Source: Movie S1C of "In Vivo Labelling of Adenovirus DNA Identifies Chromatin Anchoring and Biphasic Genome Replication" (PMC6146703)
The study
The authors put a bacterial-derived DNA-tagging system, ANCHOR3, into an adenovirus vector to follow viral genomes in living cells. The fluorescent protein OR3-GFP binds a short double-stranded DNA sequence, Anch, and oligomerizes there.

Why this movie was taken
It tests the new tag against an independent genome label. Human U2OS cells stably expressing mCherry-TAF-Iβ, a cellular protein that binds viral protein VII on adenovirus genomes, were transiently transfected with OR3-GFP and infected with the replication-deficient, Anch-bearing vector Ad5-ΔE1ΔE3-ANCHOR3-GFP. Companion movies show mock infection and a vector without Anch. Left: OR3-GFP (green). Middle: mCherry-TAF-Iβ (magenta). Right: overlay. Spinning-disk confocal, a single Z-section, started about 3 h after infection, one frame every 3 s; the printed clock runs from 00:00 to 02:00 (min:s). No scale bar in the frames.

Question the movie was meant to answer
How are the OR3-GFP and TAF-Iβ signals distributed in an infected living cell, how do they relate to each other, and do they change over time?

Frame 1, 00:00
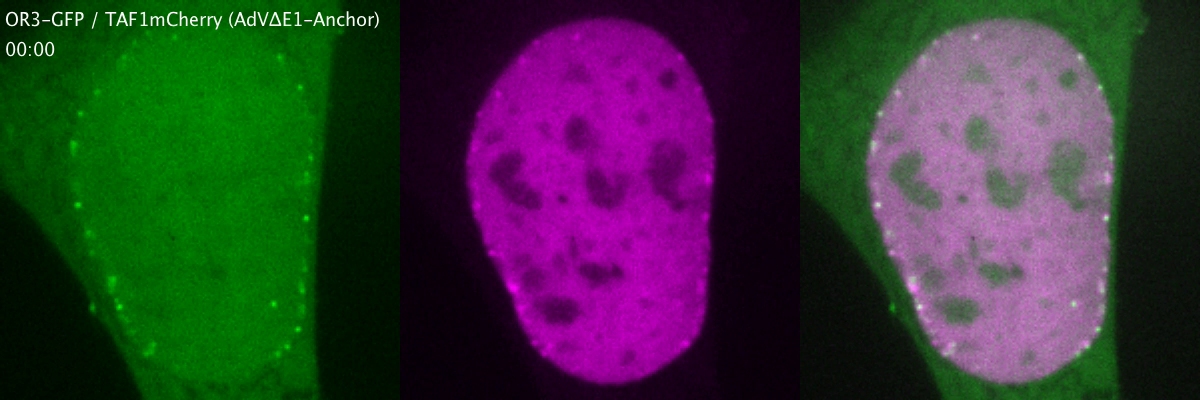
The infected cell is at the stage when adenovirus DNA has been delivered to the nucleus. In other work, partly disassembled capsids dock at nuclear pores and release linear double-stranded DNA, which enters still condensed by viral protein VII. Host TAF-Iβ, a histone chaperone, binds protein VII and helps remodel this viral chromatin. The two reporters therefore ask different things of one genome: OR3-GFP needs accessible Anch DNA on which to oligomerize, while TAF-Iβ reports protein VII.

Most OR3-GFP is an unbound pool spread through nucleus and cytoplasm, but some is concentrated in about 35 small puncta strung along the nuclear edge, with few in the interior. TAF-Iβ fills the nucleoplasm, is depleted from large irregular regions that are probably nucleoli, and is enriched at spots along the same edge. Most of the distinct TAF-Iβ spots coincide with OR3-GFP, far more often than chance positions along the edge would, which suggests that these genomes carry protein VII and also expose their Anch DNA. Many OR3-GFP puncta show no clear TAF-Iβ, as expected where a weak spot must stand out above such an abundant free nuclear pool.

The peripheral genomes have probably entered recently or are held near the envelope; this section cannot resolve which side of it they occupy. One OR3-GFP spot without obvious TAF-Iβ lies outside the nucleus, at the cell margin, and could be a cytoplasmic genome or OR3 that has accumulated without viral DNA. The following two minutes will test whether the paired signals stay together and move.

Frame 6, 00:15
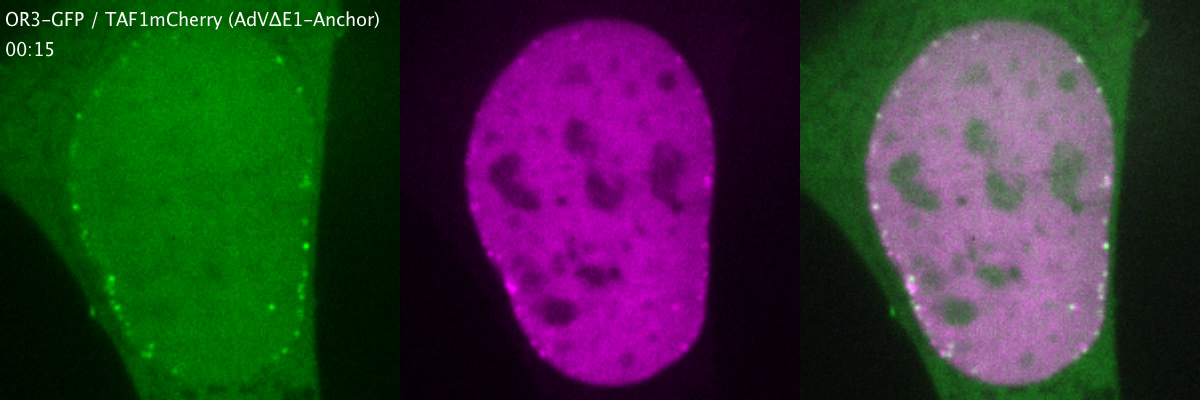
The viral genomes mostly stay held at the nuclear periphery over these 15 s. The rows of OR3-GFP puncta keep their overall arrangement, and I see no clear run of a genome from the edge into the nucleoplasm. Small changes in spacing and brightness along both sides, including a spot that becomes prominent on the straighter edge, fit local jiggling or drift through this single optical section. They need not mean new OR3 binding.

The isolated genome inside the nucleus also barely moves, and a faint TAF-Iβ spot is sometimes discernible with it, which supports its being a protein VII-bearing genome. Surrounding chromatin probably restrains it.

The two reporters are not proportional: on the lower flank, the brightest TAF-Iβ site looks TAF-Iβ-rich in the overlay, beside spots with more OR3-GFP. Genomes may differ in protein VII content or Anch accessibility, though close clustering could contribute. The OR3-GFP spot outside the nucleus persists without obvious TAF-Iβ, so its identity remains open.

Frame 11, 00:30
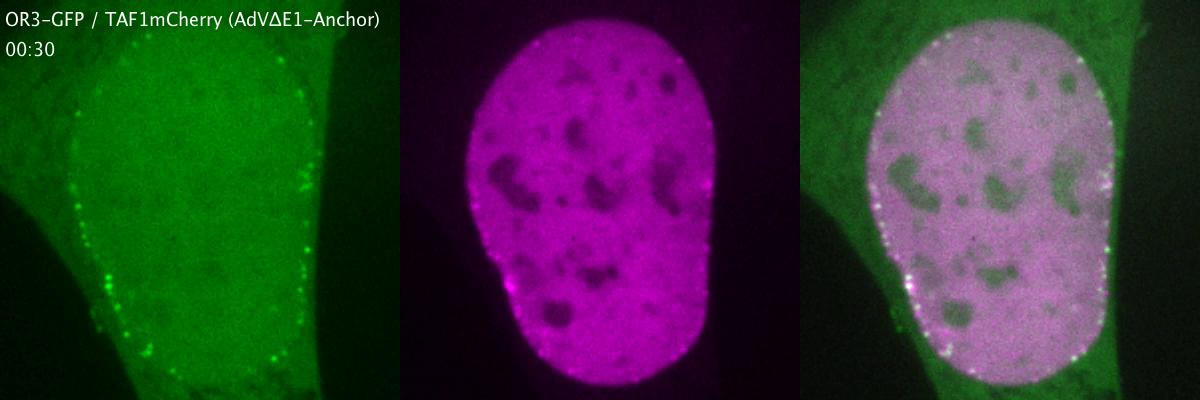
The isolated genome inside the nucleus sinks towards the limit of the imaged section. Its OR3-GFP spot is strong until about 00:21, then flickers and stands at roughly a third of its first contrast at 00:30, without an obvious sideways run. Its faint TAF-Iβ spot loses contrast over the same seconds. Weakening of both reporters suggests that the whole genome is moving out of focus, rather than that OR3 is falling off. The nucleoli seen by their lack of TAF-Iβ have also become smaller in outline since 00:00, so the section is cutting the nucleus at a changing level. The earlier inference that chromatin restrains this genome therefore holds only for sideways movement.

The peripheral genomes remain in their rows along the nuclear edge. More OR3-GFP spots stand out along the left flank and beside the right-hand nucleolus, some with TAF-Iβ; the same focus change could reveal them, so they are not evidence of new arrivals.

At the TAF-Iβ-rich site on the lower flank, a second OR3-GFP spot appears at the TAF-Iβ peak and reaches about four times its contrast at 00:00, while TAF-Iβ stays the same. The site is therefore no longer poor in OR3-GFP, and its reporter ratio is not fixed; OR3 may have accumulated on an accessible Anch site, or a second genome may have come into the section. Just below it, another TAF-Iβ spot has had almost no OR3-GFP of its own since about 00:18. Outside the nucleus, the first OR3-GFP spot at the cell margin fades as a different one appears farther along that margin.

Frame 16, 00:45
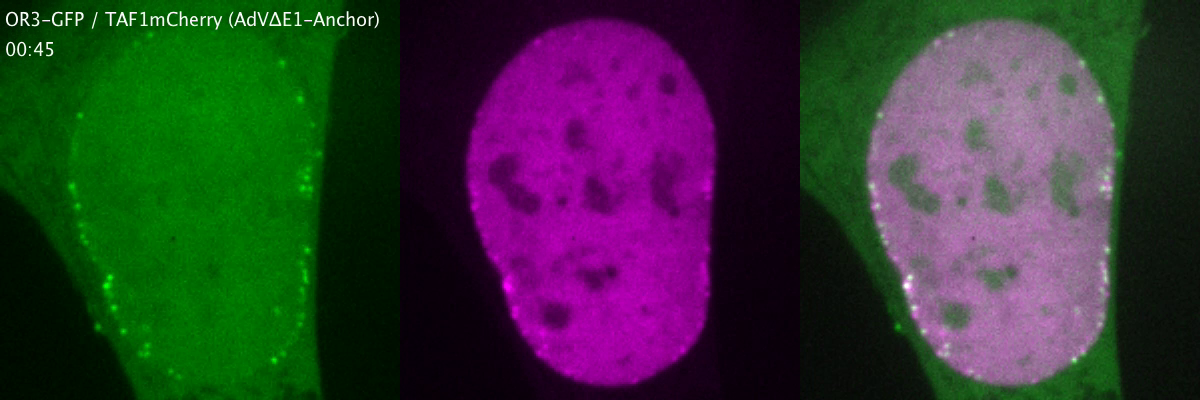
The viral genomes stay confined to the nuclear periphery, and the two reporters stay paired there. Over these 15 s the rows of OR3-GFP puncta shift only locally, with no clear run into the nucleoplasm. Along the lower right flank, TAF-Iβ now stands out as a short bright stretch beside a row of OR3-GFP spots, supporting the view that these are protein VII-bearing genomes. Slight movement into the section could explain this as easily as new TAF-Iβ binding.

The interior genome is not lost: its OR3-GFP spot brightens for single frames at 00:33 and 00:45, close to its old place, as expected of a genome bobbing up and down at the limit of the section. Beside the lowest left nucleolus, slightly inside the edge, a TAF-Iβ spot begins to stand out, with a faint OR3-GFP spot next to it.

The TAF-Iβ-rich site on the lower left flank holds its level and now carries bright OR3-GFP as well. The spot just below it remains TAF-Iβ-rich and OR3-poor, a better example of genomes that differ in protein VII content or Anch accessibility.

Outside the nucleus, the OR3-GFP spot now seen at the lower left cell margin is the second one, and another becomes distinct just beyond the right nuclear edge. Neither has obvious TAF-Iβ. Because TAF-Iβ is mostly nuclear, its absence there cannot exclude protein VII-bearing DNA; OR3 accumulations without DNA remain equally possible.

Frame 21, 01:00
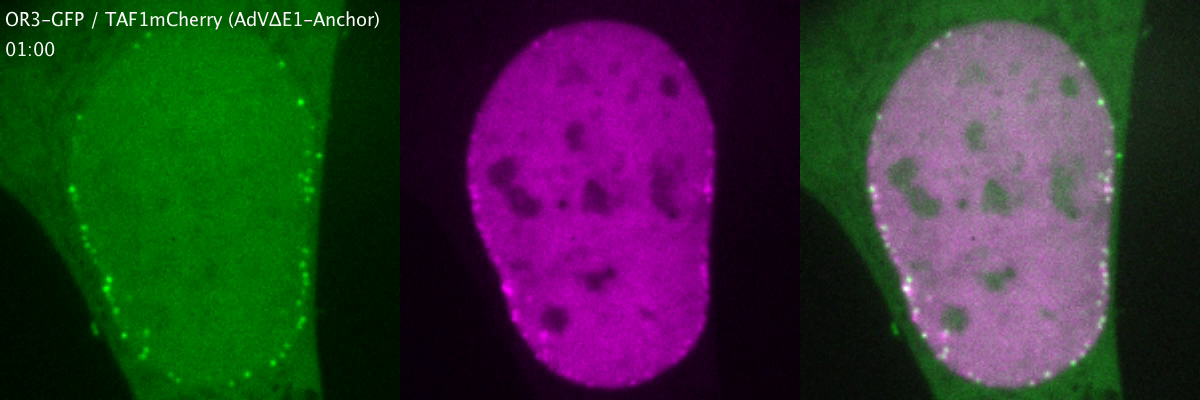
The viral genomes remain held at the nuclear periphery, and a full minute has now passed without a clear run from the edge into the nucleoplasm. OR3-GFP puncta keep their order along both flanks with only small local shifts, as expected if the genomes are tethered or caged near the envelope.

The clearest change is beside the lowest left nucleolus, slightly inside the edge, where both reporters have risen together since 00:45: TAF-Iβ is now among the more distinct spots, and OR3-GFP has about doubled next to it. A few more OR3-GFP spots stand out along the bottom edge and one brightens on the upper right edge. The nucleoli now show almost 30 per cent less area than at 00:00 while the nuclear outline has barely changed, so the section has moved through the nucleus. These spots are therefore more safely read as genomes entering the section than as new arrivals or new binding.

TAF-Iβ stays enriched at the lower left site, beside the right-hand nucleolus and along the stretch on the lower right flank, where OR3-GFP spots also persist, so these pairings last beyond single-frame flicker.

Both OR3-GFP sites outside the nucleus persist without obvious TAF-Iβ, so their identity stays unresolved.

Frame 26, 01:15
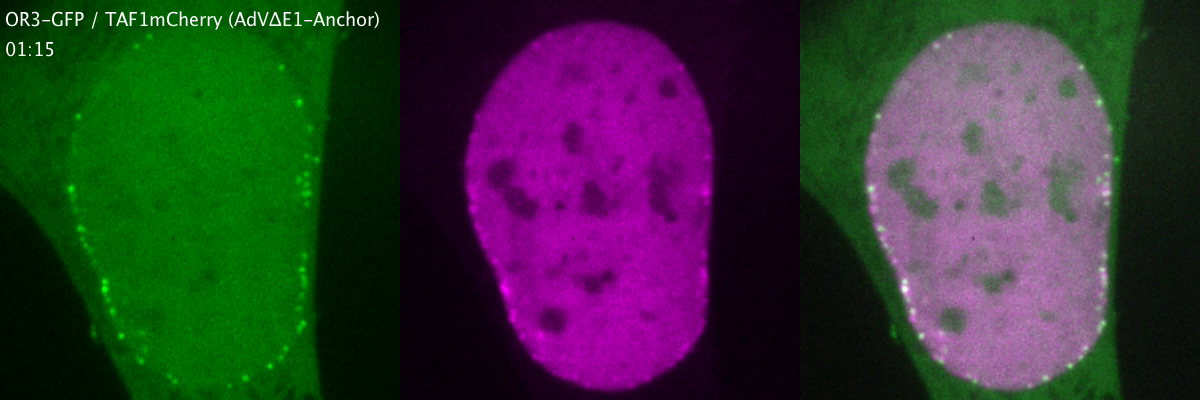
The viral genomes stay held at the nuclear periphery for another 15 s, and none makes a clear run inward. The nucleus, nucleoli included, has been creeping along its long axis since the start, by about 2 per cent of its length so far, and now also shifts very slightly sideways; the rows of OR3-GFP puncta shift with it. Whether this is nuclear movement, cell movement or stage drift, the genomes keep their places relative to the nucleus, as expected if they are attached to or caged near the envelope.

The site beside the lowest left nucleolus reaches its strongest TAF-Iβ contrast at about 01:09. By 01:15 its OR3-GFP spot has lost roughly 40 per cent of its contrast, whereas TAF-Iβ falls by about a third and remains distinct; the neighbouring OR3-GFP spots dim slightly. Partial loss of both reporters fits protein VII-bearing genomes moving slightly out of the section better than release of either protein, although the unequal loss also leaves room for two close genomes at slightly different depths.

The TAF-Iβ-rich site on the lower left flank persists with bright OR3-GFP, and the stretch on the lower right flank keeps its TAF-Iβ. The lower left OR3-GFP spot at the cell margin still lacks obvious TAF-Iβ.

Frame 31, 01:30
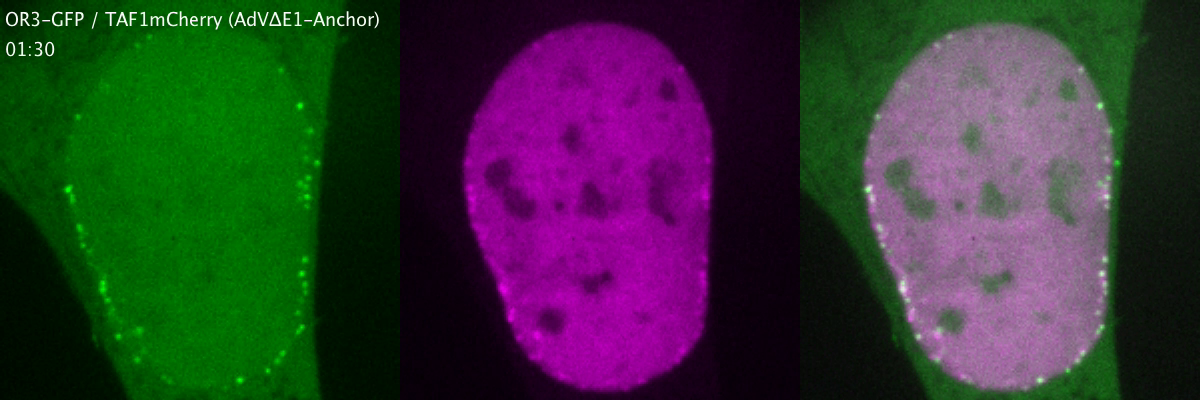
The viral genomes still hold their places at the nuclear periphery, and the site beside the lowest left nucleolus regains OR3-GFP. Its OR3-GFP spot, low from about 01:12 to 01:24, is back at its 01:00 level by 01:30, while TAF-Iβ beside it has stayed distinct throughout at nearly constant contrast. The OR3-GFP peak lies slightly toward the nucleolus from the TAF-Iβ peak, so two close genomes with different reporter ratios are probable, one of which may be moving in and out of the section; changing OR3 binding on one genome cannot be excluded.

The TAF-Iβ-rich site on the lower left flank loses some contrast in the last few frames, and OR3-GFP there weakens with it. This paired decline fits a cluster of genomes shifting slightly relative to the focal plane better than loss of TAF-Iβ alone. The OR3-poor spot just below keeps its TAF-Iβ, so that difference has now lasted more than a minute. On the lower right flank the reverse happens: OR3-GFP brightens beside a steady TAF-Iβ stretch.

The OR3-GFP spot at the lower left cell margin becomes faint, whereas the one beside the right edge persists without obvious TAF-Iβ.

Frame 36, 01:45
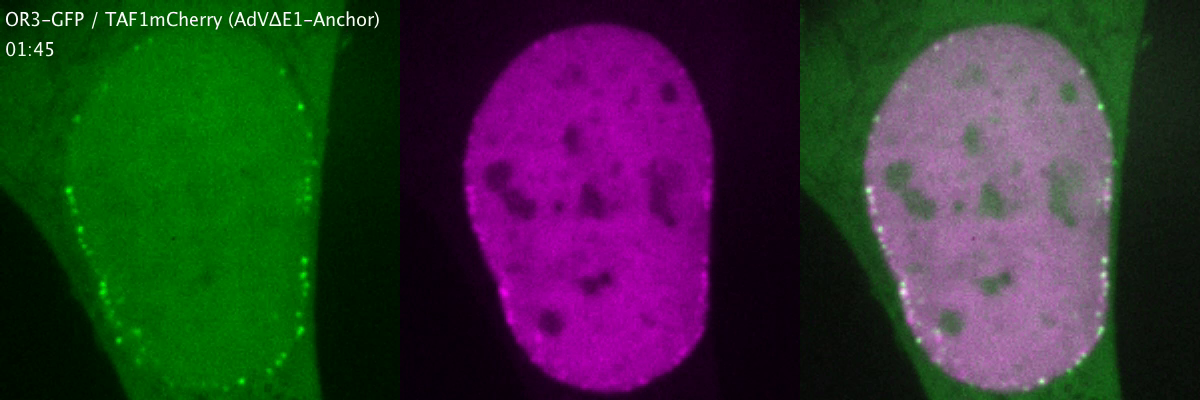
The viral genomes stay at the nuclear periphery without any genome running inward. On the lower right flank, the TAF-Iβ stretch remains distinct, as it has since about 00:48, and the OR3-GFP beside it stays bright after its earlier rise. A slight change in depth of neighbouring genomes would raise one reporter more than the other if their ratios differ.

The site beside the lowest left nucleolus keeps both reporters. TAF-Iβ is slightly weaker than at 01:30 but still well above the free pool, and OR3-GFP fluctuates around its 01:30 level with a brief peak at 01:36. This is fluctuation rather than loss of either protein.

The interior genome first seen at 00:00 reappears at about 01:33 as a small OR3-GFP spot close to where it had been relative to the nucleus, and fades within a few frames. If it is the same genome, it has moved mainly in depth for a minute and a half, which fits confinement by surrounding chromatin.

TAF-Iβ at the enriched lower left site stays at the somewhat lower level reached at 01:30. The OR3-GFP spot at the lower left cell margin fades into background, and the one just outside the right edge dims for a single frame at 01:45, still without obvious TAF-Iβ.

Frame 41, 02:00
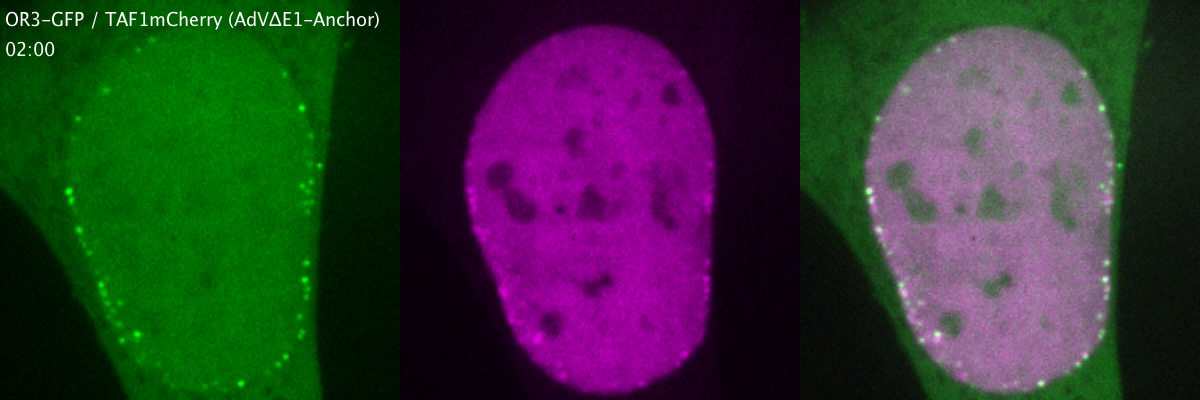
The viral genomes end the two minutes where they began, held along the nuclear periphery, with no clear run into the nucleoplasm. The site beside the lowest left nucleolus brightens in OR3-GFP, which roughly doubles between 01:45 and 01:51 and stays high to 02:00, while TAF-Iβ rises only by about a quarter. The brighter spot could be a genome coming into focus or a second genome joining it in the section; more OR3 on one genome is also possible, and the frames cannot separate these. A smaller OR3-GFP spot also appears slightly inside the edge higher on that flank at about 01:48.

At the enriched lower left site TAF-Iβ weakens again and looks more broken up, and OR3-GFP weakens with it, to about half its 01:15 contrast, as expected for a cluster of genomes shifting apart or leaving the section. The OR3-poor spot below it still holds its TAF-Iβ. Just outside the right edge, OR3-GFP remains bright without obvious TAF-Iβ, whereas the spot at the lower left cell margin does not return.

Overall, OR3-GFP and TAF-Iβ mark many of the same peripheral sites in varying proportions. Their pairing supports OR3-GFP as a genome label, although protein VII and Anch accessibility are inferred. Two minutes in one drifting section is too short to exclude slower genome movement or protein VII loss.

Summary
The movie follows incoming adenovirus genomes through two properties: OR3-GFP oligomerizes on accessible Anch DNA, and the host chaperone TAF-Iβ binds protein VII on viral DNA. At 00:00 both proteins have large free pools. OR3-GFP fills nucleus and cytoplasm, whereas TAF-Iβ is mostly nuclear and depleted from probable nucleoli. Both are also concentrated at puncta strung along the nuclear edge, many of them shared, as expected for genomes that still carry protein VII. One interior genome, with faint TAF-Iβ, sinks towards the limit of the section by 00:30 and resurfaces briefly at 00:33, 00:45 and probably 01:33. The peripheral genomes keep their order to 02:00, shifting only locally while the nucleus creeps along its long axis by about 3 per cent of its length, with no clear run inward. Beside the lowest left nucleolus, both reporters emerge between 00:45 and 01:00; TAF-Iβ then stays distinct, while OR3-GFP dips around 01:15 and doubles after 01:45. OR3-GFP puncta rise from about 35 to nearly 50, but the nucleoli lose about 30 per cent of their outlined area, a sign that the section moves through the nucleus, so new arrivals are not shown.

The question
The movie answers it well for two minutes in one section. OR3-GFP is diffuse throughout the cell plus puncta, mainly at the nuclear periphery; TAF-Iβ is nucleoplasmic plus weaker peripheral spots. About three quarters or more of distinct TAF-Iβ spots carry OR3-GFP, against about a quarter to a third of chance positions along the edge. In the companion movies, the vector without Anch gives many peripheral TAF-Iβ spots without matching OR3-GFP, and the mock-infected cell has neither a row of OR3-GFP puncta nor TAF-Iβ spots, so the pairing depends on Anch. The signals are not proportional: a spot on the lower left flank stays TAF-Iβ-rich and OR3-poor from about 00:18 to 02:00, and many OR3-GFP puncta lack clear TAF-Iβ. Over two minutes the overall pattern is stable, while individual sites fluctuate. The free TAF-Iβ pool hides weak spots, and one drifting section cannot follow genomes in depth, so complete colocalization and slower change remain untested.

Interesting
First, genomes stay at the nuclear periphery, in dense rows along the lower flanks and sparser at the top. They may be tethered, caged by peripheral chromatin or still docked at pores. In the companion cell without Anch, TAF-Iβ spots cover the nuclear surface when focus reaches it, so the row is probably a slice through a shell. Confined TAF-Iβ spots were also seen in other infected U2OS cells (PMC4557953). Confinement in this section is fairly certain; its cause is not. Volumetric tracking over hours with nuclear pore and lamin markers, with and without lamin perturbation, would test this.

Second, the TAF-Iβ to OR3-GFP ratio differs between sites and changes within them. At the brightest lower left site OR3-GFP rises about fourfold by 00:30 at constant TAF-Iβ, and both decline after 01:30; the spot below stays OR3-poor. Genomes might differ in protein VII content or Anch accessibility, or clusters may shift in depth. Confidence is high for the difference and low for its cause. Three-dimensional ratio measurements with protein VII staining and DNA FISH could separate these.

Third, OR3-GFP spots occur outside the nucleus without obvious TAF-Iβ: two in turn at the lower left cell margin, gone by about 01:45, and one beside the right nuclear edge, distinct from about 00:40. Bright OR3-GFP spots also occur outside the nucleus in the mock-infected and no-Anch cells, so such spots do not by themselves mark viral DNA. They could be OR3 accumulations or, less securely, exposed cytoplasmic genomes. FISH and capsid staining would discriminate.

